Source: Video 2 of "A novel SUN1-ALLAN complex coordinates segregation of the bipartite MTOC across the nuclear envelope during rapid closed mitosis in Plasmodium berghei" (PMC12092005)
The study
The authors tag and delete genes in the rodent malaria parasite Plasmodium berghei to study how the nuclear envelope and microtubule-organising centres behave during male gamete formation. After activation, the male gametocyte is known to replicate its genome three times (1N to 8N) within about 8 min while the nuclear envelope stays intact.

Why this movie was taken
It is part of the basic description of ALLAN, an allantoicase-like protein. The parasites carry ALLAN with GFP at its C-terminus (green); no gene is deleted. Blue should be DNA stained with Hoechst, as in the matching still images; the caption does not name it. Single panel, live widefield fluorescence (63x oil objective) of purified gametocytes put in ookinete medium to activate them. The caption says activated for 1-2 min; the text cites the movie for male gametocytes. The frame interval is not given and no clock is printed; many frames are repeats (about 61 distinct of 210). Scale bar 5 µm.

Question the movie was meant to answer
Where in the gametocyte is ALLAN-GFP soon after activation, and does its distribution change over time?

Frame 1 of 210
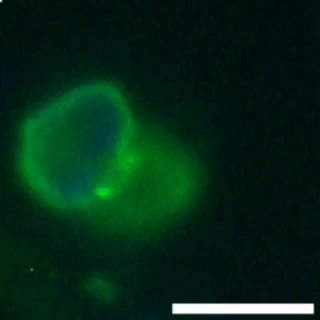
This is a *Plasmodium berghei* male gametocyte, recently activated to make gametes. In about 8 minutes such a cell copies its genome three times inside an intact nuclear envelope. From other work, its microtubule-organising centre (MTOC) spans that envelope: a nuclear part organises spindles, while a cytoplasmic part builds the basal bodies from which axonemes grow. As these duplicate and separate, the two sides must stay coupled so that each gamete gets both a genome and a flagellum. The movie asks where ALLAN-GFP, expressed with no gene deleted, sits in this machinery and whether it moves.

At this moment ALLAN is already concentrated locally. One intense, short bar, roughly 0.6 µm long, lies against the edge of the Hoechst-stained DNA, and a weaker, more diffuse spot lies about 1.5 µm away along the same side. That position suits an MTOC at the nuclear envelope, but there is no MTOC or envelope marker to prove it. The weaker spot could be a second, out-of-focus site. A fainter ALLAN rim encloses the DNA region; it may be nuclear envelope or a thin layer of cytoplasm, which widefield blur cannot separate. The dim adjoining body could be more cytoplasm or a neighbouring cell.

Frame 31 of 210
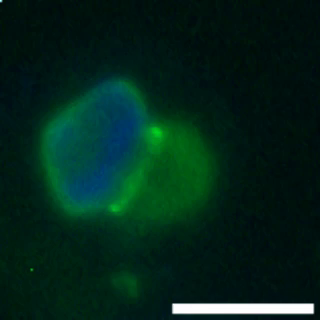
The two ALLAN sites move apart along one face of the DNA, their spacing roughly doubling from 1.5 to 3 µm in small, steady steps. Both shift in opposite directions relative to the cell, so drift cannot explain it, although tilting of the cell could contribute. The weaker spot sharpens into a compact focus comparable to its partner, supporting the idea that it was a second, out-of-focus site.

This is what separating, duplicated MTOCs would look like. In this species the first spindle is known to form by 1-2 min, and the basal bodies stay attached to its poles and are carried round the envelope with them [PMC8789139], so a spindle is the likely driver, but neither part is labelled. The ALLAN between the foci draws out into a band just outside the bulk of the DNA. It may be protein along the envelope or a cytoplasmic seam seen edge-on. Its position does not exclude a spindle, because in other work the first spindle and its kinetochores form a bridge along one side of the nucleus, just inside the membrane [PMC7340582].

The Hoechst signal strengthens, which fits replication, but dye uptake or focus could do the same.

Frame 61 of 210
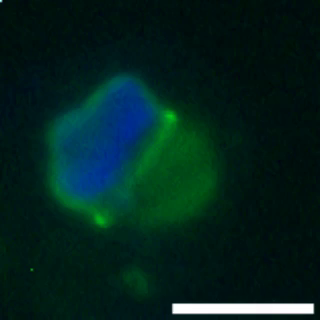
The two ALLAN foci keep separating at a fairly even pace, from about 3 to 4.4 µm apart, and now sit near opposite ends of the DNA. Both stay compact and sharp, so tilting of the cell is a weaker explanation than before. The simplest reading is duplicated MTOCs moving to opposite poles, probably driven by spindle microtubules lengthening inside the nucleus, though none are labelled.

The lower focus has left the seam with the adjoining body and follows the end of the DNA-containing body, where the ALLAN rim is drawn into a point. That ties it to the nuclear side, perhaps to an envelope under outward pull. The band beside the DNA still reaches the upper focus but fades before the lower one, so it is not a continuous bridge between poles.

The DNA becomes a more compact, brighter bar roughly parallel to the pole axis, with no split into two masses. Brightening again fits replication, but dye uptake remains possible.

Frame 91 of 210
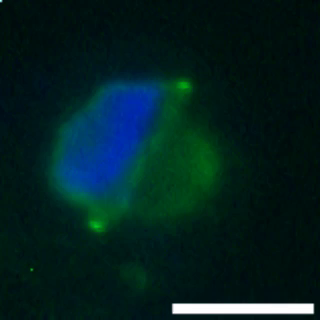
The two ALLAN foci keep separating without slowing, from about 4.4 to 5.8 µm apart. Most of the travel now belongs to the upper focus, which moves along the DNA's flank to a position just past its corner, while the lower one creeps slightly farther out. Both lie outside the bulk of the DNA, on points where the faint ALLAN outline is drawn out. The outline loses its angular shape and lengthens along the pole axis, whereas the DNA inside barely lengthens and mainly narrows, so the poles are leaving the chromatin behind. That fits poles pushed apart within an intact envelope by a lengthening spindle, though pulling from the cytoplasmic side would look similar.

The ALLAN band dims no faster than the adjoining body, so its fading is probably general rather than a loss from this site, and the foci keep their contrast. The band now runs on toward both drawn-out tips, so together with the rim it nearly closes an outline around the DNA, as an envelope would. A spindle could lie just inside it: the DNA is brightest along this flank, and a small faint lobe of Hoechst reaches from its lower corner toward the band, possibly chromatin near the spindle.

The DNA remains one mass and brightens further, so the poles have separated without visible division of the genome.

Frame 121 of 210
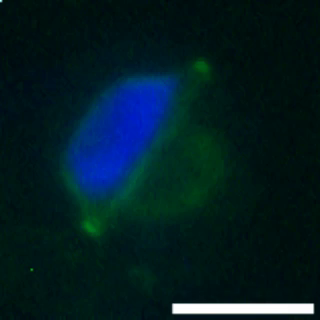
The two ALLAN foci are still being carried apart, from about 5.8 to 6.9 µm, with perhaps a slight slowing in the last steps. Most of the travel again belongs to the upper focus. The DNA mass narrows and extends its upper corner the same way, so the gap between focus and DNA hardly grows. The faint ALLAN outline funnels into the lower focus, and a tapered strand reaches the upper one. Poles anchored in one continuous envelope, probably stretched by a lengthening spindle, would reshape the nucleus like this. Pulling from the cytoplasm or some rotation of the cell is not excluded.

ALLAN dims at both foci, and also along the flank band and in the adjoining body. Such a general loss points to bleaching or focus rather than release from the poles. The band persists, thin and straight, near the pole-to-pole line, so it could still be envelope, cytoplasmic seam or spindle-associated protein.

The DNA stays a single, brighter mass with no visible segregation.

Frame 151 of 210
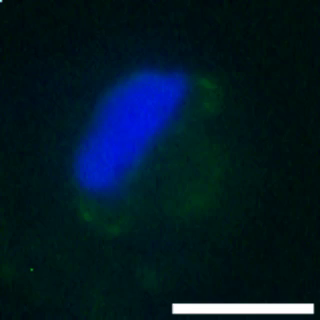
Each ALLAN focus now resolves into two, so the cell goes from two sites to four while the genome stays in one mass. The lower focus goes first: it stretches into a short bar, then parts into two spots about 1.1 µm apart, nearly across the old pole axis. The upper focus follows a little later, splitting obliquely to about 0.8 µm. Happening at both ends in sequence, this is unlikely to be noise or defocus, and fits MTOC separation for a second round, with each pole probably founding a new spindle. In other work the later rounds are likewise not synchronous [PMC7340582]. The ALLAN outline's pointed tips become blunt, each end now spanned by its pair, as if the envelope's corners travelled with the foci.

Outward travel has ended. Pole spacing peaks near 7 µm, then shortens to about 5.9 µm between pair midpoints, mostly as the upper pair drops back. Part of this comes from the new upper spot appearing on the inner side, but the outer members also approach, to about 6.2 µm. The first spindle may have stopped pushing or disassembled, although cell tilt could also shorten the distance.

The flank band dims with everything else, and somewhat more than the adjoining body toward the end, but it can still be traced as a line between DNA and body. It does not break and draw back to the poles as the kinetochore bridge of a finishing spindle is known to do [PMC7340582], so an envelope or seam is the better reading. The DNA bar slims mainly at its lower end and lengthens only slightly, without visible segregation.

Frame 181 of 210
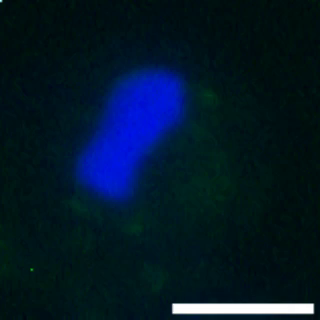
The lower pair of ALLAN foci now repeats the first separation at right angles to it: its members part steadily from about 1.1 to 2.2 µm, straddling the end of the DNA. This supports a second round of MTOC separation, probably with a new spindle lengthening between them. At the upper pole, only one focus remains clear. Its partner fades into a faint smear, probably through bleaching or defocus, so I cannot tell whether that pair is also separating.

The genome changes shape to match. The DNA broadens clearly at both ends while its middle narrows only slightly, so a waist appears mostly because the ends widen, and its lower end flattens nearly parallel to the line between the two lower foci. New spindles spreading chromatin across each end of one nucleus could do this. Gathering of chromatin into two lobes is possible, but the mass stays joined and separation is not shown; rotation could also contribute.

ALLAN keeps dimming in the adjoining body too, and the summed signal at the foci falls roughly in step with it, which again favours bleaching over release from the poles.

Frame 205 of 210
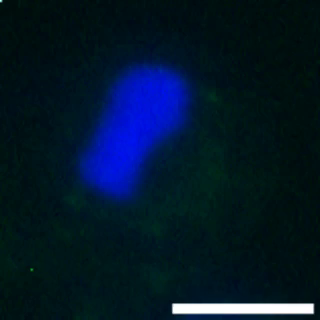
The second-round separation at the lower pole probably continues. The two ALLAN foci there part from about 2.2 to 3 µm, mostly because the one nearer the adjoining body moves outward, while its partner stays by the DNA's corner. This repeats the range covered early in the first separation, as a newly lengthening spindle would predict, but the foci are now barely above background, so the last distances are rough. At the upper pole one focus persists almost unmoved, flickering in and out of view, and its partner cannot be followed, so a matching second separation there remains unproven.

The genome still forms one continuous mass. Its upper lobe rounds and widens slightly, sharpening the notch on the flank facing the adjoining body, but the waist does not clearly narrow. Spindle forces may be reshaping chromatin within one nucleus, though slight rotation could do the same.

ALLAN thus begins concentrated at MTOC-like sites beside the DNA and stays with them as they separate and multiply. Its final fading probably reflects bleaching, not release.

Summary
The male gametocyte repeatedly multiplies its microtubule-organising centres while its genome stays in one nucleus. ALLAN-GFP forms foci beside the DNA where such centres would lie, although no MTOC, microtubule or envelope marker confirms this. With no clock, only movie frames can be given; activation is stated as 1-2 min. In other work the MTOC kinase NEK1-GFP reaches opposite sides of the nucleus by 3 min and splits again at 3-4 min [PMC11414920], so this movie probably covers a similar window.

Two foci 1.5 µm apart at frame 1 separate to 4.4 µm by frame 61 and about 7 µm by frame 121, passing the opposite ends of the DNA. This fits poles probably pushed apart by a lengthening spindle. Between frames 121 and 151 outward travel ends, spacing shortens to about 5.9 µm, and each focus becomes two. The lower pair then parts across the old axis, to 2.2 µm by frame 181 and roughly 3 µm by frame 205; the upper pair cannot be followed.

The DNA narrows with little lengthening, then becomes waisted as its ends widen, without dividing. Hoechst rises smoothly, about fourfold in all, as replication predicts, but dye uptake could contribute. ALLAN fades everywhere, probably through bleaching.

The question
Soon after activation, ALLAN-GFP is concentrated in two foci at the edge of the DNA, with a weaker rim around the DNA region and diffuse signal in the adjoining body (frame 1). Its distribution does change: the foci move to opposite ends of the DNA (frames 31-121), become four (frame 151), and one pair separates again (frames 181-205). ALLAN therefore appears to stay with MTOC-like sites as they multiply.

The movie answers clearly that ALLAN is focal and moves. It answers only partly where ALLAN sits, because widefield imaging without markers cannot separate envelope, spindle pole and basal body. The weaker rim and flank band most resemble envelope: they outline the DNA together, the band persists between the poles instead of breaking and drawing back, and SUN1-GFP, a protein of a nuclear-envelope family, gives a similar rim and flank line in the companion movie of another cell. Late fading could hide a small true loss, though the foci fade roughly in step with the rest of the cell, and this is one cell.

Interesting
1. The lower focus splits before the upper (frames 121-151), and its products part nearly perpendicular to the first axis. Poles may license their next round independently, with orientation set by space or the old spindle. I am fairly sure of the order here; later rounds were also non-synchronous with a kinetochore marker [PMC7340582], but the orientation may not be general. Timed 3D imaging of many cells with spindle and basal-body markers would test it.

2. The ALLAN outline is drawn into points at the foci, which lie beyond the DNA (frames 61-121), then the tips turn blunt and pole spacing shortens around the split. The envelope may be under spindle tension that is later released or shared between two poles. Confidence is moderate for the deformation and low for the release, since tilt could mimic it. Co-imaging envelope and tubulin, then depolymerising microtubules, would test this.

3. The DNA becomes waisted without separating (frames 151-205), mainly because each end widens. Second-round spindles may spread chromatin across each end of the nucleus before division. Confidence is low, because rotation could contribute. Kinetochore and spindle markers in 3D would show whether the lobes match spindles.

